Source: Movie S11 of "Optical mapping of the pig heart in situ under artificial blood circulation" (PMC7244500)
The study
The authors develop camera-based optical mapping of cardiac electrical activity in open-chest, anaesthetised pigs, with the heart left in the body, using the fluorescent voltage-sensitive dyes di-4-ANBDQBS and Cardiogreen (indocyanine green).

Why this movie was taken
It records the dye-loading step under artificial blood circulation (cardiopulmonary bypass). A 100-mL saline bolus of 120 µmol/L Cardiogreen plus blebbistatin (to stop contraction) was injected via an aortic root cannula, over no more than 2 min, with the aorta clamped. Single greyscale panel of near-infrared dye fluorescence, brighter meaning more signal; Cardiogreen is also used clinically to visualise vessels. The imaged field is the anterior heart surface (right ventricle, anterior interventricular sulcus, left ventricle), about 55 × 55 mm, 128 × 128 pixels, 0.43 mm per pixel. No structures are labelled; orientation and the filter set for this clip are not stated. Printed clock runs from 3.0 to 87.5 s in the usable frames; scale bar 10 mm.

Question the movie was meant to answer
Where and when does dye fluorescence appear on the heart surface during loading, and how does its distribution change over time?

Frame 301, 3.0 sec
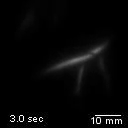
The anterior pig heart is fed by epicardial coronary arteries, chiefly the left anterior descending (LAD), which runs in the interventricular sulcus. They give off surface branches and penetrating arterioles that supply a dense capillary bed around the myocytes, and cardiac veins then drain that bed. With the aorta clamped, a bolus delivered into the aortic root has the coronary ostia as its main outlet, so Cardiogreen and blebbistatin should follow this arterial tree. Cardiogreen binds plasma proteins and stays largely in vessels in clinical use; here it must also reach myocyte membranes to report voltage, while blebbistatin has to enter the myocytes to inhibit myosin. The movie tests how evenly the coronaries deliver the dye.

At 3.0 s the heart is in an early arterial phase. Dye fills a straight trunk, visible for about 25–30 mm and probably the LAD, and two fainter side branches leading off one flank, probably diagonals to the left ventricle. The muscle between them is still almost dark, so little dye has reached the microcirculation. A short dim break in the trunk probably marks overlying tissue or a crossing vein, since dye lies on both sides. A very faint patch away from the trunk may be another supplied region, but its identity is unclear.

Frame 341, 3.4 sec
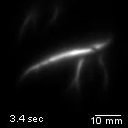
The bolus is moving quickly down the epicardial arteries, and the heart is still moving beneath it. The probable LAD brightens strongly and its filled length grows from about 26 to 38 mm, with the dye advancing toward the vessel's tapering, presumably apical, end. Most of this gain comes in about 0.1 s, between 3.2 and 3.3 s, just after the trunk begins to bend from straight to arched and its side branches shift by 2–3 mm. The myocardium is therefore probably still beating, before blebbistatin has taken effect. The surge follows this swing, so the beat probably helps drive it: contraction may squeeze intramural branches and leave the dye in the surface trunk, or relaxation may let dye in. The movie does not show the phase of the beat.

The nearer side branch now fills a distal fork, and the faint patch noted earlier resolves into a vessel with a second beside it, perhaps right ventricular branches. The break travels with the trunk, supporting overlying tissue or a crossing vein. The muscle remains dark; the halo along the trunk is probably scattered light.

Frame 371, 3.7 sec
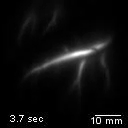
The bolus is now spreading sideways into smaller epicardial branches. Dye enters a short new twig on the flank of the probable LAD opposite the presumed diagonals. It appears by 3.6 s and persists, so it is probably a small right ventricular branch. Across the sulcus, one presumed right ventricular artery fills about 5 mm further, and its neighbour's second limb becomes clearer, showing that these territories are also receiving dye, though more faintly. The LAD's visible end gains no length, and its apical half loses roughly a quarter of its signal: after the first surge, dye may be leaving through branches faster than it is replaced, or the vessel may be squeezed, narrow or dive deeper.

The heart surface carries the LAD and its side branches about 3 mm toward the diagonal side by 3.6 s, then mostly back by 3.7 s. This quick reversal strengthens the case for continuing beats, though the contraction phase remains unknown. The trunk break persists. The myocardium stays dark, so capillary filling is not yet evident; the faint haze beside the LAD could be early small-vessel filling or scatter.

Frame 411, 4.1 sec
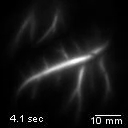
The coronary tree is now filling its smaller branches along both flanks of the probable LAD. On the presumed right ventricular side, the twig seen earlier lengthens to about 4–5 mm and begins to fork, and two more appear beside it. Fainter twigs emerge toward the left ventricle, the nearer diagonal's fork fills further, and both right ventricular arteries carry dye farther. Branches on both sides are therefore receiving dye.

The LAD's filled end also advances a few millimetres around its apical curve, so the earlier halt was temporary rather than the end of the visible vessel. This advance and the brightening of the diagonal begin by 3.8 s, before most twigs appear. Coming roughly half a second after the first surge, it could reflect beat-gated inflow, but two surges do not establish a rhythm.

The heart surface then carries the LAD 2–3 mm toward the diagonals and straightens its arch, so motion persists. The muscle between branches remains mostly dark, without clear capillary filling.

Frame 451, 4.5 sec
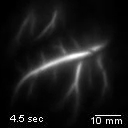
The coronary tree keeps filling toward its finer ends while the heart still beats. The surface swings the LAD back from the diagonal side, about 2 mm by 4.2 s and nearly 3 mm by 4.3 s, restoring its arch; the artery then lingers there before starting to return by 4.5 s. With the similar swings at about 3.6 and 4.1 s, this suggests beats roughly half a second apart, so the motion looks rhythmic even though pulsed dye inflow remains unproven.

Dye advances a few millimetres farther around the LAD's apical curve and along one limb of the diagonal's fork. A thin vessel between the diagonals and a small left ventricular twig also become clearer. The diagonals still appear detached from the LAD, so their origins probably lie beneath fat or a vein in the sulcus. The right ventricular arteries change little beyond moving. The muscle stays mostly dark, so the visible dye is still chiefly arterial.

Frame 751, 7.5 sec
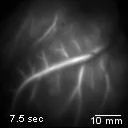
The dye is now passing from the epicardial arteries into the microcirculation. The myocardium, nearly dark at 4.5 s, brightens steadily, with a diffuse blush faint by 6.0 s and clearest from about 7.0 s. It is strongest on the presumed right ventricular side and between the diagonals, and about half as bright in the distal left ventricular region, so loading is uneven. The upstream trunk is too bright for its own change to be read until late, but between about 6.9 and 7.5 s the LAD dims while the muscle goes on brightening. The blush is therefore probably arteriolar and capillary filling rather than scatter alone. Whether dye has reached myocyte membranes cannot be told.

Twigs on both flanks lengthen and sharpen. A dark band now stands out beside the upstream LAD and meets its break, favouring a still dye-free vein, though fat remains possible.

The heart keeps beating about every 0.5 s, but one beat near 7.0 s comes early, only about 0.4 s after the last and before the surface has swung fully back. The LAD then rests straight and toward the diagonals from 7.3 to 7.5 s. An early beat followed by a pause suggests an extra beat, and a rest in this position suggests it is the relaxed one. Blebbistatin has not stopped motion.

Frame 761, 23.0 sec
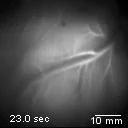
The coronary circulation has moved from arterial to venous phase: dye has crossed the capillary bed and is leaving through cardiac veins. The LAD, the brightest vessel at 7.5 s, is now a dark band along the same course, and the nearer diagonal is also a dark stripe. Dye-poor fluid has probably followed the bolus into these arteries, though the changeover itself was not seen.

Bright veins now flank the LAD and the diagonal. The right ventricular-side vein meets its partner where the LAD's break lay, and their common trunk follows the earlier dark band, strongly supporting a crossing, then dye-free vein over fat. These are probably the anterior interventricular vein and its tributaries.

The myocardium is much brighter, especially on the right ventricular side, and dimmer toward the apical region. Its signal outlasts the arterial dye, consistent with dye held in capillaries or tissue, but membrane binding remains unproven. This single later frame cannot show whether beating has stopped.

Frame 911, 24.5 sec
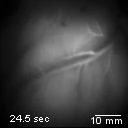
The coronary veins are now clearing their dye as more dilute blood or perfusate follows through the capillary bed. Between 23.0 and 24.5 s the two veins flanking the LAD and their common trunk dim steadily, the left ventricular-side vein faster than its partner. The finest tributaries, beside the diagonal and in the apical left ventricle, fade almost into the muscle while the larger collectors remain visible. This order fits washout from the drainage bed towards the trunk, although thin vessels also lose contrast first. The LAD and diagonal stay dark, so no second bolus has entered them.

The myocardium does not share this loss: after a field-wide dimming in the first 0.1–0.2 s, probably a start-up imaging effect, both walls hold nearly the same signal. Dye therefore probably remains in capillaries, interstitium or bound to cells, which these frames cannot separate.

The heart still beats: the sulcus vessels swing about 2–3 mm away from the diagonals near 23.2, 23.6 and 24.2–24.3 s. The second beat comes about 0.4 s after the first and is followed by a pause of roughly 0.65 s. This pattern suggests a premature beat with a compensatory pause rather than slowing, so blebbistatin has not yet abolished motion.

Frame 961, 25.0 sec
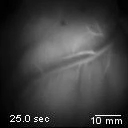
The heart is still contracting rhythmically while the coronary veins drain slowly. The sulcus vessels and nearby right ventricular surface move about 2.5 mm away from the diagonal side, mostly between 24.6 and 24.7 s, then return more slowly by 24.9–25.0 s. This beat comes a little under 0.5 s after the one before, so the heart is back at about its usual spacing after the earlier pause. The upstream right ventricular vessels move less, perhaps because they lie nearer the heart's attachment to the great vessels. Blebbistatin has evidently not yet uncoupled contraction, plausibly because it must diffuse into the myocytes and occupy enough myosin.

The dye distribution changes little: the veins stay brighter than the muscle, the LAD and diagonal stay dark, and the myocardial signal persists. The left ventricular wall looks brighter only mid-swing, so that probably reflects changing illumination rather than dye delivery. Washout is therefore slow compared with one beat.

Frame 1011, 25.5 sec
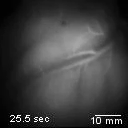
The heart completes another contraction cycle, still at about the rate seen during arterial filling. The sulcus vessels move about 2–3 mm away from the diagonals between 25.1 and 25.2 s, then drift back more gradually by about 25.4–25.5 s. This beat follows the last by 0.5 s, or about 120 per minute. Whether the heart's own pacemaker or electrical stimulation sets this rate is not shown; the study's companion mapping movies include hearts stimulated every 500 ms, so pacing is possible. The rate therefore says little about blebbistatin, which inhibits myosin rather than membrane excitation, so its effect should appear mainly as smaller movement, and none is evident.

With the heart back near its starting position, the finer left ventricular veins stand out less, including those beside the diagonal and farther upstream, while the main collectors stay bright. This probably continues peripheral washout, although image smoothing could contribute. The myocardial signal is largely unchanged, and the LAD and diagonal remain dye-poor. The left ventricular wall brightens again mid-swing, supporting a motion effect.

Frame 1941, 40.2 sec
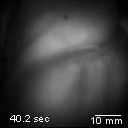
Dye has now largely left the coronary veins but stays in the heart muscle, so the myocardium has become the main dye-holding compartment. The left ventricular-side vein sinks to the muscle's level by about 29 s and its right ventricular-side partner fades more slowly, leaving only a faint band beside the LAD; the common trunk is dark by 40.2 s. The LAD and diagonals remain dye-poor, showing as dark stripes between loaded territories, although the LAD lightens slightly at about 39–40 s, perhaps from a trace of new dye.

The muscle does not fade with the veins. Both walls hold their signal through 32.5 s, the right ventricle gaining a few per cent, and are about 8% brighter when recording resumes at 38.0 s. This favours retention over simple transit, probably through binding to cell membranes or leakage into the interstitium. In rabbit hearts, Cardiogreen fluoresces more when bound to proteins and lipids (PMC5554165), but the step is similar across the whole field, so changed illumination is also likely.

The heart still swings 2–3 mm about every 0.5 s. Two beats, near 29.1 and 31.1 s, come about 0.37 s after the last and are followed by pauses of about 0.66 s, again suggesting premature beats. Blebbistatin has not clearly reduced contraction.

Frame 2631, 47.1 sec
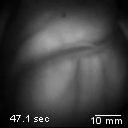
The myocardium keeps its dye while the coronary vessels stay largely clear, so loading has settled into a tissue-held phase. At similar points of the beat, both ventricular walls are as bright as at 40.2 s or about 3% brighter, whereas the veins had lost nearly all their contrast between 25 and 40 s. A near-plateau favours slow exchange from membranes, interstitium or trapped plasma rather than dye merely passing through capillaries, but these pools still cannot be separated. The LAD, both diagonals and the common venous trunk stand out as dark channels. The LAD darkens further in sudden steps near 40.5 and 43.1 s, each within about one beat, as if last traces of dye were being flushed out; no substantial inflow is visible. The apical territory remains dimmer, through poorer delivery or surface curvature.

The heart still beats every 0.5 s, except that the last beat, at 47.1 s, comes 0.4 s after the one before and may be premature. Its sulcus swings roughly 1.5–2.5 mm upstream and 3–4 mm toward the apex, where the wall is probably freer to move. Blebbistatin has therefore not visibly uncoupled excitation from contraction, and voltage recordings now would still carry motion artefact.

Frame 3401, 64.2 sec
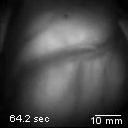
The myocardium still holds its dye, with no net washout in the roughly 17 s since 47.1 s. At matching beat positions both ventricular walls are about 13–16% brighter. Most of this is a step of similar size over the whole field across the unrecorded interval from 47.5 to 57.0 s, followed by a slow rise of a few per cent. A uniform step suggests changed illumination, but dye delivered unseen is possible, as is slow redistribution onto membranes and proteins, where Cardiogreen fluoresces more (PMC5554165).

The LAD, diagonals and venous trunk are mostly dark, and a fine stripe between the diagonals is clearer, probably a small vessel without dye. From about 60.7 to 61.9 s, however, the LAD's dark band lightens by roughly a tenth relative to the muscle, then darkens again within about one beat. This is probably a weak, brief inflow of dye, although a change in vessel filling could contribute.

The heart still beats every 0.5 s, with no early beats, and the sulcus swings about 1.5–2 mm upstream and 3–4 mm toward the apex, much as before. A minute into the recording, blebbistatin has therefore not visibly weakened contraction, perhaps because too little has reached or remained at the myosin.

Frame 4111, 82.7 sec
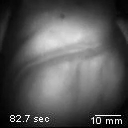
The coronary arteries have carried a second wave of dye into the heart. The LAD, still dark when recording stops at 66.6 s, is a bright line that curves towards the apex when it resumes at 78.0 s, and the nearer diagonal has refilled along its old course. Both stand out most at about 80.5–81.5 s. Dark bands beside both are probably veins not yet reached by the new dye, so this looks like an early arterial-to-capillary stage rather than venous return. Both ventricular walls are also about 14–17% brighter at comparable beat positions, with the dim apical region gaining proportionally most. This fits added dye reaching the microcirculation, though changed illumination between recordings may contribute.

The source is probably a later part of the injection; recirculated dye is less likely if the clamp isolates the root. The arrival itself was not seen.

The arterial signal is already waning: the diagonal fades by about 82 s and the LAD line weakens, while the muscle stays bright. Contractions still come every 0.5 s with roughly 2–3 mm excursions, so blebbistatin has not visibly stopped movement.

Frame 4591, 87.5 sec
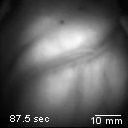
The coronary tree has cleared its second dye wave from the arteries, and a weak further inflow may be starting. The LAD line fades and then drops away within about a beat near 84.3 s, its apical end lingering slightly longer, so by 85–86 s the vessel is a broad dark band again. Dye-poor fluid has probably replaced the dye, and the abrupt end suggests that its supply at the root was cut off quickly. Narrow, faintly bright strips now flank the LAD where the veins drained earlier, consistent with modest venous return of the second wave. From about 87.0 s a thin brighter line splits the dark band in the upstream LAD. It persists through the next swing of the heart to 87.5 s, so it is probably new dye rather than motion, which would favour uneven delivery of the bolus.

Both ventricular walls stay about as bright at matching beat positions, so the muscle still retains dye as the artery clears; the apical territory remains dimmer. The heart still beats every 0.5 s, swinging 2–3 mm, so these frames show no clear blebbistatin effect by the end.

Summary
The heart's own coronary circulation loads the dye: arteries carry it from the aortic root to capillaries, veins drain the rest, and some stays in the muscle. From 3.0 to 4.5 s Cardiogreen filled the probable LAD, then the diagonals, right ventricular branches and fine twigs, while the myocardium stayed mostly dark. A muscle blush then grew steadily and was plain by 7.0–7.5 s. After a gap in the recording, by 23.0 s the arteries had become dark bands between bright veins. The veins lost most of their contrast by about 29–32 s and had largely cleared by 40.2 s, but the myocardium kept its signal to the end, suggesting retention in membranes, interstitium or trapped plasma. The LAD lightened weakly at 60.7–61.9 s. A stronger second wave was already in the LAD when recording resumed at 78.0 s and cleared near 84.3 s; a faint line at 87.0–87.5 s may be further inflow. The heart beat every 0.50 s in every recorded segment, with a few early beats before 48 s, so blebbistatin had not visibly stopped contraction.

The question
The movie answers this partly. The order of early loading is clear: epicardial trunk and branches at 3.0–4.5 s, then diffuse myocardial blush by 7.5 s. The venous phase at 23.0–25.5 s and the tissue-held phase at 40.2–64.2 s are also clear, with a second arterial wave by 78.0 s. The final distribution is broad but uneven, strongest in the right ventricular wall beside the sulcus and weaker toward the apex. Unrecorded intervals (7.5–23.0, 32.5–38.0, 47.5–57.0 and 66.6–78.0 s) hide the change from artery to vein and the second wave's arrival. Muscle brightness steps up by about 8–17% across the last three, by similar fractions in most of the field, and brief flashes mark the segment starts, so illumination may contribute to these steps. Brightness cannot give dye concentration or show membrane binding. A companion Cardiogreen mapping movie (Movie S7) does show voltage signals over the heart surface on both sides of the sulcus, so this dye can reach membranes under these conditions.

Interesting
First, dye delivery looks intermittent. The LAD was mostly dark from 23.0 to 66.6 s apart from slight lightening, then refilled, although the injection could last up to 2 min. Its abrupt clearing near 84.3 s, within about a beat, also suggests stop-start supply. Uneven infusion or mixing at the root seems likelier than recirculation, with moderate confidence. Synchronised recordings of injection flow and aortic root pressure would separate them.

Second, the muscle kept dye after the veins cleared, and looked dimmer near the apex. Retention is fairly certain; its compartment is not, and surface curvature could explain the regional difference. Matched illumination maps, perfusion microspheres and microscopy of sampled tissue, or a plasma-confined tracer, would test this.

Third, contraction persisted at 120 beats per minute, with excursions near 3 mm toward the apex throughout. The near-constant 0.50 s interval matches the 500 ms stimulation used in companion movies, so pacing is likely but not shown. Several beats came about 0.4 s after the last; where the next beat was recorded, pauses of about 0.65 s followed, as expected for premature beats interrupting a fixed rhythm. A stimulus marker or electrocardiogram would settle this. Persistent motion is clear, but a modest loss of force could be missed. Too little blebbistatin may have reached or stayed at myosin, or uptake may need longer. Varying dose and contact time while measuring tissue drug, ventricular pressure and wall strain would distinguish these.

